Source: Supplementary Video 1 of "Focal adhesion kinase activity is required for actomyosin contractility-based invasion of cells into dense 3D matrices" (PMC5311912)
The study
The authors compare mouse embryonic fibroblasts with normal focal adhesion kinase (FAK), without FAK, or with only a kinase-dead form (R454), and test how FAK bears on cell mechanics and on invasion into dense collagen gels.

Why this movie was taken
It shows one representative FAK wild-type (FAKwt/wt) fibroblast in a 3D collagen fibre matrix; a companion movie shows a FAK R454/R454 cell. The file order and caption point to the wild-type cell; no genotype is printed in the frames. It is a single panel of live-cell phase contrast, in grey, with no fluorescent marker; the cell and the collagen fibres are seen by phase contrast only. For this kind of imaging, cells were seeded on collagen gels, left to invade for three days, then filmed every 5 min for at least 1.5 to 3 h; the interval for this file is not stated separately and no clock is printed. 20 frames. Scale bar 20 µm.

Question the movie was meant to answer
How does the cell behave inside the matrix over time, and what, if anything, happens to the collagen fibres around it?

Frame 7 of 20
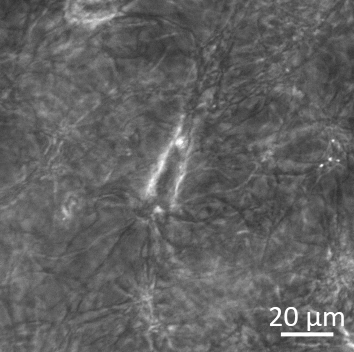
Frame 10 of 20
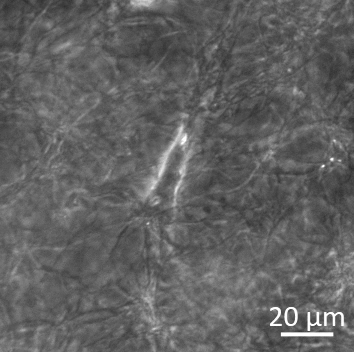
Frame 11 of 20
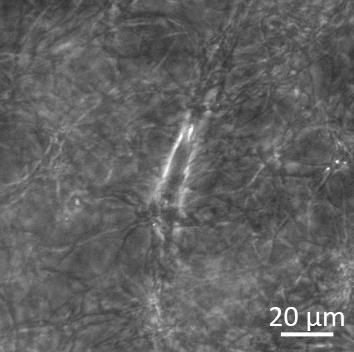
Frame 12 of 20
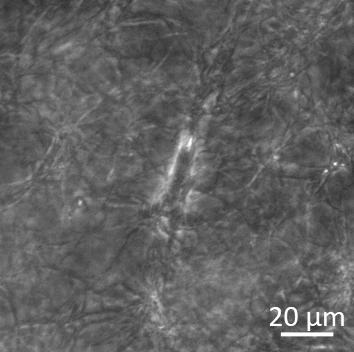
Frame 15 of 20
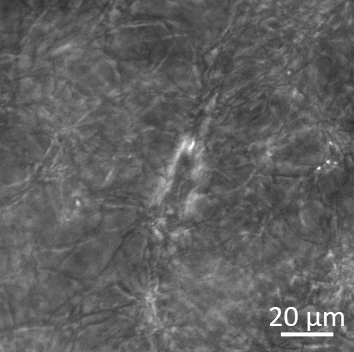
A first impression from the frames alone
Two kinds of traction release: one as the cell lengthens, one as it shortens. Seen: at frame 8 the collagen beyond both ends moves away from the cell while the compact bright structure and the end margin move outward. At frame 20 the collagen recoils by a similar amount, but the compact structure jumps about 8-9 µm toward the knot and the margin draws in. Established: fading actomyosin tension lets a still-attached cell be stretched by the recoiling gel, whereas failing adhesions let a contracting cell snap inward as the gel springs away. Inference: the same matrix recoil may hide two events, relaxation with grip kept (frame 8) and slip of the rear (frame 20). The sign of cell-end motion against matrix motion could separate them without labels. The notes describe both releases but do not draw this contrast. There is only one example of each, and the compact structure is an imperfect marker of the cell end.

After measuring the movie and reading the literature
A cell gives way gently, then snaps inward
In one fibroblast, collagen sprang back strongly twice, once while the visible cell end moved slightly outward with the fibres and once while that end snapped inward, possibly because its grip failed.

What decides the mechanism cannot be tested here: there is no adhesion, myosin or membrane marker, no depth series, and nothing after frame 20. This is one cell with one large recoil of each sign.

The motions are real. From frame 7 to 8, collagen beyond the upper end moves 1.09 µm outward and collagen beyond the knot 1.15 µm the other way; from 19 to 20 the values are 1.39 and 1.12 µm. These are the two largest openings of 19 intervals. The vectors diverge from the cell and global sharpness is steady.

The cell end moves oppositely. At frame 8 the compact structure moves 3.5 µm outward and the bright margin 1.5 µm, about as far as nearby collagen. At frame 20 they move 7.7 µm and 6.1-8.5 µm inward. Fibre pattern beyond the tip then matches at only 0.61, near the 0.53 of unrelated patches, against 0.76-0.93 in 18 other intervals; off-axis collagen holds at 0.90. A failed grip or torn tail fits best (about 65%).

Several measurements go against a wider claim. Frame 20's tip pattern resembles frames 7-11 more than frame 19. That fits recoil from an earlier pull, but also a local depth change. Of five margin retractions of 1.9 µm or more, only one came with recoil. Of four openings above 0.5 µm, one came with inward motion, one with outward and two with almost none. Across 19 intervals neither the structure (rho -0.10) nor the margin (rho -0.02) tracks opening. The proposed sign rule is not supported as a classifier.

Frame 8 as relaxation with grip kept is weaker (about 40%). The margin had withdrawn about 6 µm one interval earlier without collagen motion, so both events may be retraction plus recoil, caught differently by coarse sampling. The authors' outline of what appears to be this cell also extends well beyond the bright margin, so the true tip may not have been tracked.

The R454 movie shows no comparable recoil (strain at most 0.95%), but its cell is rounded and is a weak control.

In the passages and figures seen, the paper gives contraction and pooled flow amounts only. Frame 20 resembles published stretch-and-recoil migration, and matrix relaxation with clustered integrins is known under blebbistatin. What remains is the contrast in one untreated cell. Next: 10-30 s imaging with paxillin, membrane and depth in many cells.

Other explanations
1. One kind of event sampled differently (about 40%): retraction at 6->7 then recoil at 7->8; both in one interval at 19->20. For: checks. Against: tip pattern kept through 6->8 (0.80, 0.84), nearly lost at 20.
2. The bright structure is a mobile internal or halo feature, not the end. Supported as a limit: it moves alone, and the authors' outline of what appears to be this cell reaches about 42 µm on my axis by eye, against about 27 µm for structure and margin in frames 1-4. The true tip was therefore perhaps never tracked.
3. Local depth change at frame 20 (about 25% as main cause). For: tip pattern resembles frames 7-11. Against: sharpness at the tip 4.23 to 3.91 and off-axis 2.85 to 2.86, little change; collagen diverges at both ends.
4. A neighbouring cell at lower left pulls collagen at frame 20. Lower-left collagen moves about 1-1.5 µm downward. It may add to the lower recoil; it does not readily explain the upper one.

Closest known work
Nearest: PMC6414652 (opened). Fibroblasts stretch deformable fibre matrices, then trailing-edge failure gives sudden recoil and cell translocation, with forward and rearward bead displacements; also seen in collagen gels. Same kind as frame 20; their recoil distances are far larger (58.7 µm). Left as new: only the contrast with a recoil in which the end moves out with the fibres, seen once.
PMC4643399 (opened passages): adhesions tug and uncouple from collagen; blebbistatin relaxes the ECM while protrusions increase and activated integrins stay clustered. Both halves known separately; relaxation there is drug-induced.
PMC2764386 (opened passages): cycles of protrusion and retraction move fibres; no such classes in passages read.
PMC6863396 (opened passages): active rear retraction in 3D; no such contrast in passages read.
PMC6478854 (title and opening only): dynamic fibroblast contractions deform collagen.

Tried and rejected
Sign of end motion as a general classifier: not supported with compact structure or margin. Plain scrambling of fibres at frame 20: narrowed, since the pattern partly returns to frames 7-11. First flow script gave no output; replaced in a check. Radial median flow missed the visible recoils; replaced by fitted strain, which shows them. Stage drift or global focus step: rejected. Exact tip recoil at 19->20: not measurable, matches ambiguous.

